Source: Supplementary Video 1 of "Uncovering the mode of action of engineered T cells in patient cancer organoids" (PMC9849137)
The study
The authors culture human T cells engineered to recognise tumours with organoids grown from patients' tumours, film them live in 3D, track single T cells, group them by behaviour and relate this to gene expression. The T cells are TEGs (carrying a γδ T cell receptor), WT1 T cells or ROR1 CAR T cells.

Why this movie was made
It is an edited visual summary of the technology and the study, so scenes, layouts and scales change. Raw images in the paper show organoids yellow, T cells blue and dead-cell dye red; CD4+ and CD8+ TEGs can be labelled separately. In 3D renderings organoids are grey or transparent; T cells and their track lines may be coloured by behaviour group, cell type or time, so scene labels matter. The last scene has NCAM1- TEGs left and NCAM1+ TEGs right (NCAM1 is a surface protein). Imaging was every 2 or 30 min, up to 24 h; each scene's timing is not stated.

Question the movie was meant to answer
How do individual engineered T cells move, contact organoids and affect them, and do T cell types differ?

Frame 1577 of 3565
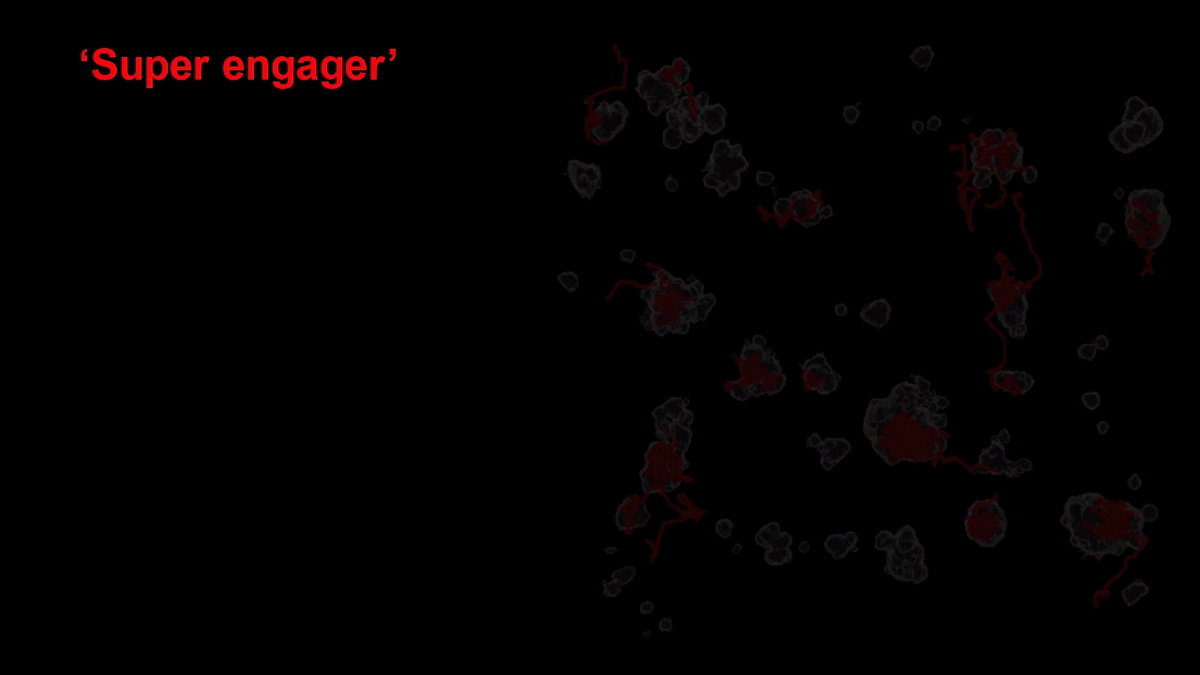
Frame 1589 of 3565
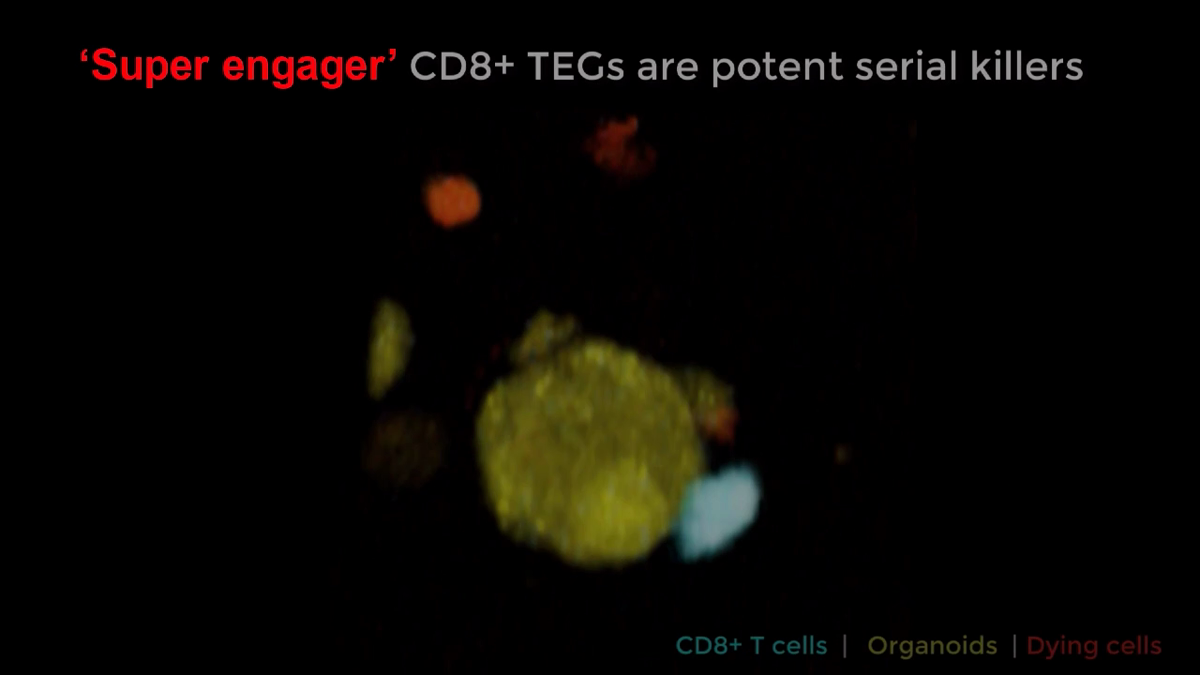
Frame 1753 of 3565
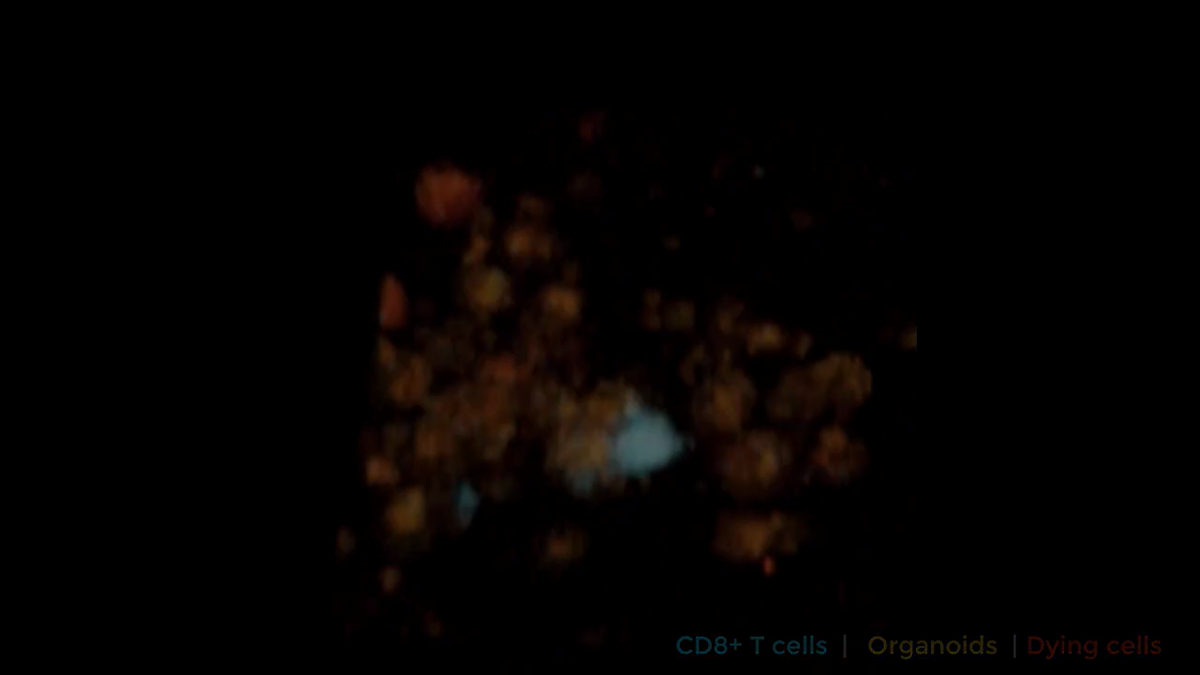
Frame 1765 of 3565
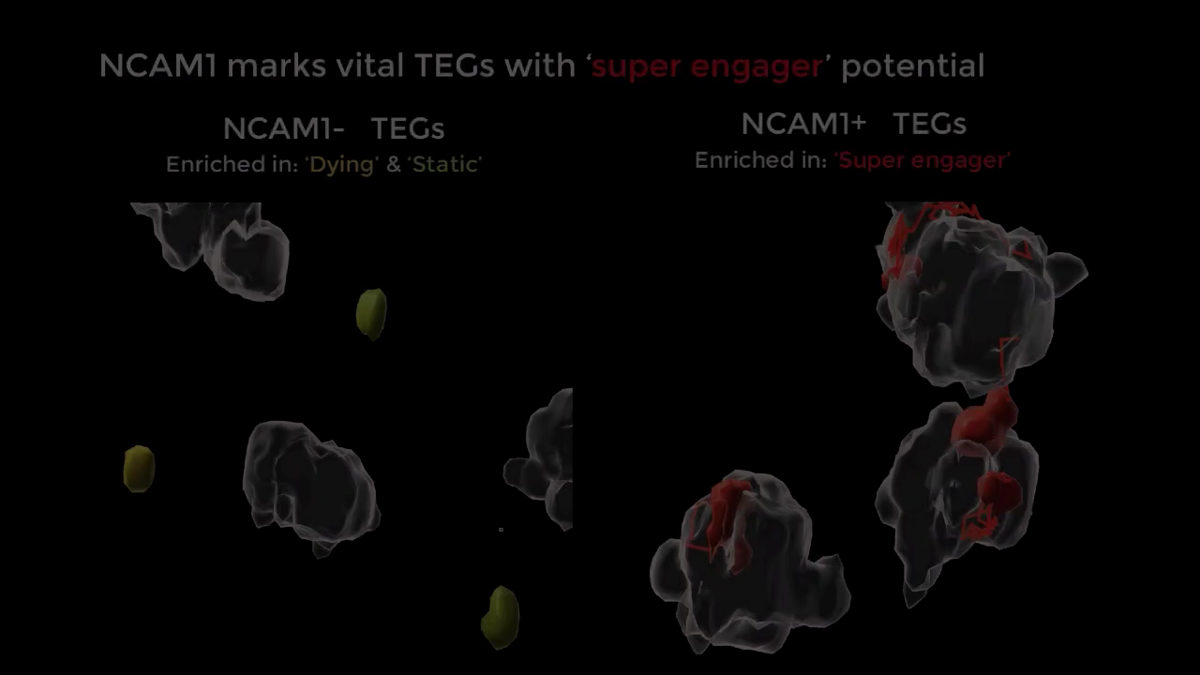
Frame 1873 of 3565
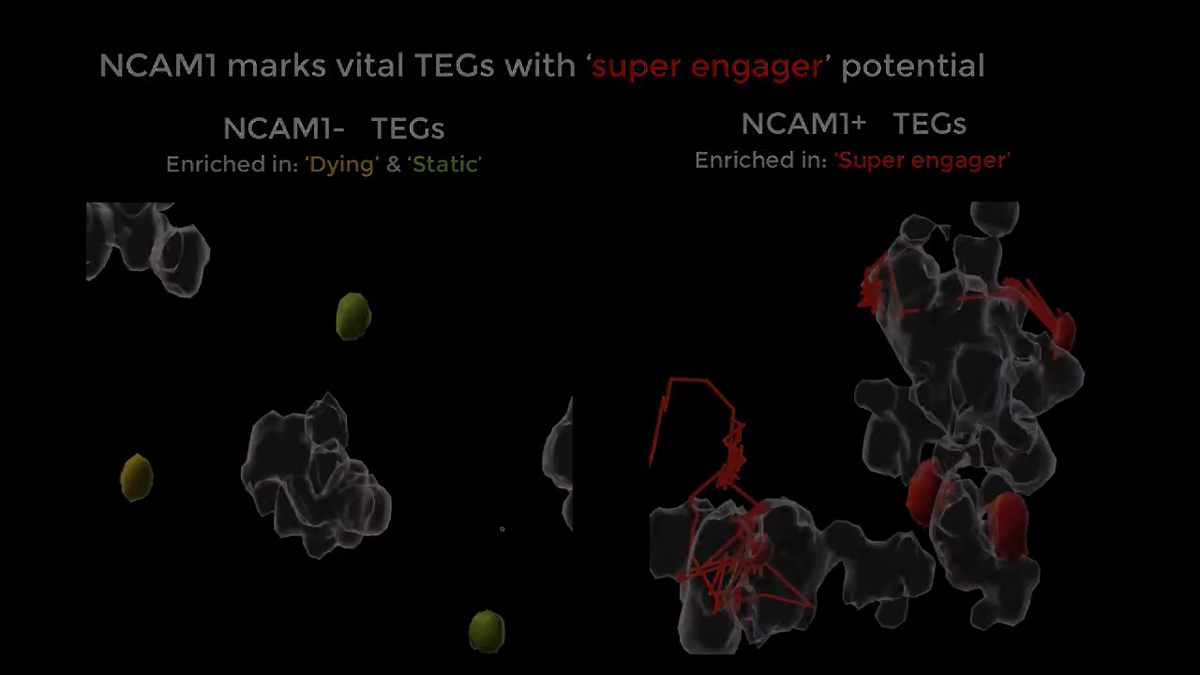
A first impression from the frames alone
Tumour cells seem to detach before they are fully dye-positive, and the core falls apart while still unstained. Many released rounded pieces carry tumour signal with only partial dye, whereas the core stays tumour-positive until late. Loss is slow, then accelerates. Inference: loss of adhesion may come before membrane rupture, so some deaths could result from detachment (anoikis) or from caspase cleavage of junctions rather than from one lethal hit per cell. That would let one T cell appear to kill many cells and would change what 'serial killing' counts mean.

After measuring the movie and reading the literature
Dying tumour fragments leave before fully staining dead
In one organoid being taken apart by one engineered T cell, nearly all loose pieces next to it are already partly stained by the dead-cell dye while the remaining ball is not, which fits ordinary cell suicide breaking cells up before their membranes leak fully; the cause was not tested.

What cannot be tested comes first: there is no caspase or junction reporter, no single-cell trace from contact to release to staining, and only one organoid with one T cell. The cause of the pattern is therefore inferred.

The pattern itself is real. On a green-to-red index where the live core reads about 0.95 and a long-dead cell in view about 0.33, the core stays at 0.91-1.07 through frame 1723. A mask blind to colour finds at most 0.45% reddish core in 12 of 12 frames from 1603 to 1669, and a pasted dead cell is detected even at 30% brightness. Small reddish patches do appear at the core's edge at 1669 and 1681, and dye beneath the T cell would be missed. Core loss accelerates about fivefold.

The loose pieces were counted without a colour limit. Of 135 sightings within 15 px of the core, 113 were partly stained, 14 strongly stained and 8 unstained. Of all 405 sightings, 13 were unstained, none wider than 40 px, and none of 17 pieces over 60 px was unstained. Sightings repeat the same pieces, so these are not independent cells. Two pieces could be followed and both reddened after release; a right-hand seed mixed objects and gave no clean delay.

So release before full staining is supported, but 'before any staining' is not, except for a small minority. The simplest reading is ordinary apoptosis: caspases dismantle junctions, the cell shrinks or breaks up, and full dye entry comes later. TO-PRO-3, one of the two dyes, enters early apoptotic cells through pannexin channels and gives an intermediate signal before rupture. Yellow and red here are also the same dye mixture excited by two lasers, so some orange may be display mixing or blur, which is the main rival.

Death caused by detachment is neither shown nor excluded. Small unstained pieces could be shrunken cells, and dye could enter within the roughly 25 min between frames (inferred from Fig. 4d stamps). But no large unstained piece was seen to leave. Another scene shows red cells still attached, so the order may not be general.

The paper shows the event in Fig. 4d and counts kills over time; I found no analysis of the order. The nearest paper, PMC6288192, already separates intermediate apoptotic from high lysed TO-PRO-3 staining. PMC8410835 already questions one-hit killing. What is left is a single illustration that late dye entry may misplace the time of a kill in this assay.

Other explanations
A. Living cells detach, then die by anoikis (about 7%). For: core unstained; 8 of 135 near-core sightings unstained; two pieces redden later. Against: 0 of 17 large (>60 px) and 0 of 13 unstained pieces look like an unstained large cell. Not excluded: dye could enter within the 25 min between frames, and small pieces may be shrunken cells.
B. Display or dye mixing as main cause (about 15%). Yellow and red are the same NucRed Dead/TO-PRO-3 mix excited at 561 and 633 nm, and channels can be recombined. For: final debris stays orange; core blur and projection give intermediate colour near the edge. Against: far pieces are also intermediate; the dead reference stays about 0.33 in the same frames.
C. Dye cannot reach the core (about 3%). Against: the outer rim is as unstained as the centre.
D. Full membrane rupture before release (about 5%). For: 14 of 135 near-core sightings strongly stained; a check scene. Against: core almost without red despite a working control.

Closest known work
Nearest: PMC6288192 (opened passages): apoptotic cells and bodies sit in a TO-PRO-3 low/intermediate gate and lysed cells in a high gate, because dye first enters through caspase-opened pannexin. Same dye and logic; differs in being flow cytometry of Jurkat/THP-1. What is left as new is only the same pattern seen around one organoid under T-cell attack.
PMC8289853 (opened): impermeant dyes, TO-PRO-3 included, do not cleanly report membrane rupture.
PMC5663759 (opened passages): apoptotic bodies, generally 1-5 um, can carry DNA; flow cytometry.
PMC6801678 (opened passages): caspases cut epithelial junction proteins in apoptosis; no T cells.
PMC8410835 (opened passages): CTL serial killing, 1.8 +/- 1.5 h from binding to death, additive sublethal hits; no detachment.
PMC8771540 (opened passages): caspase-3 imaging of T-cell attack on organoids, limited bystander death; no release order in passages read.
PMC9849137 (opened): the source; shows the event, order not analysed.

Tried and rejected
Automatic linking: 366 tracks, 12 of five frames or more, 0 born at the edge, so no population delay. Hand seeds: 5 of 7 unusable (one locked onto the core, one lost, one duplicated the lower-left piece, two merged on the right-hand object). My first size count excluded yellow pieces and so was biased; replaced by a check. Colour-defined core red fraction discarded as circular. No obvious splice in 1597-1747; fades excluded. Micrometre sizes not used, because Fig. 4d's 30 um bars would make the T cell implausibly large. The claim that no unstained piece leaves is withdrawn: 13 of 405 sightings are unstained.

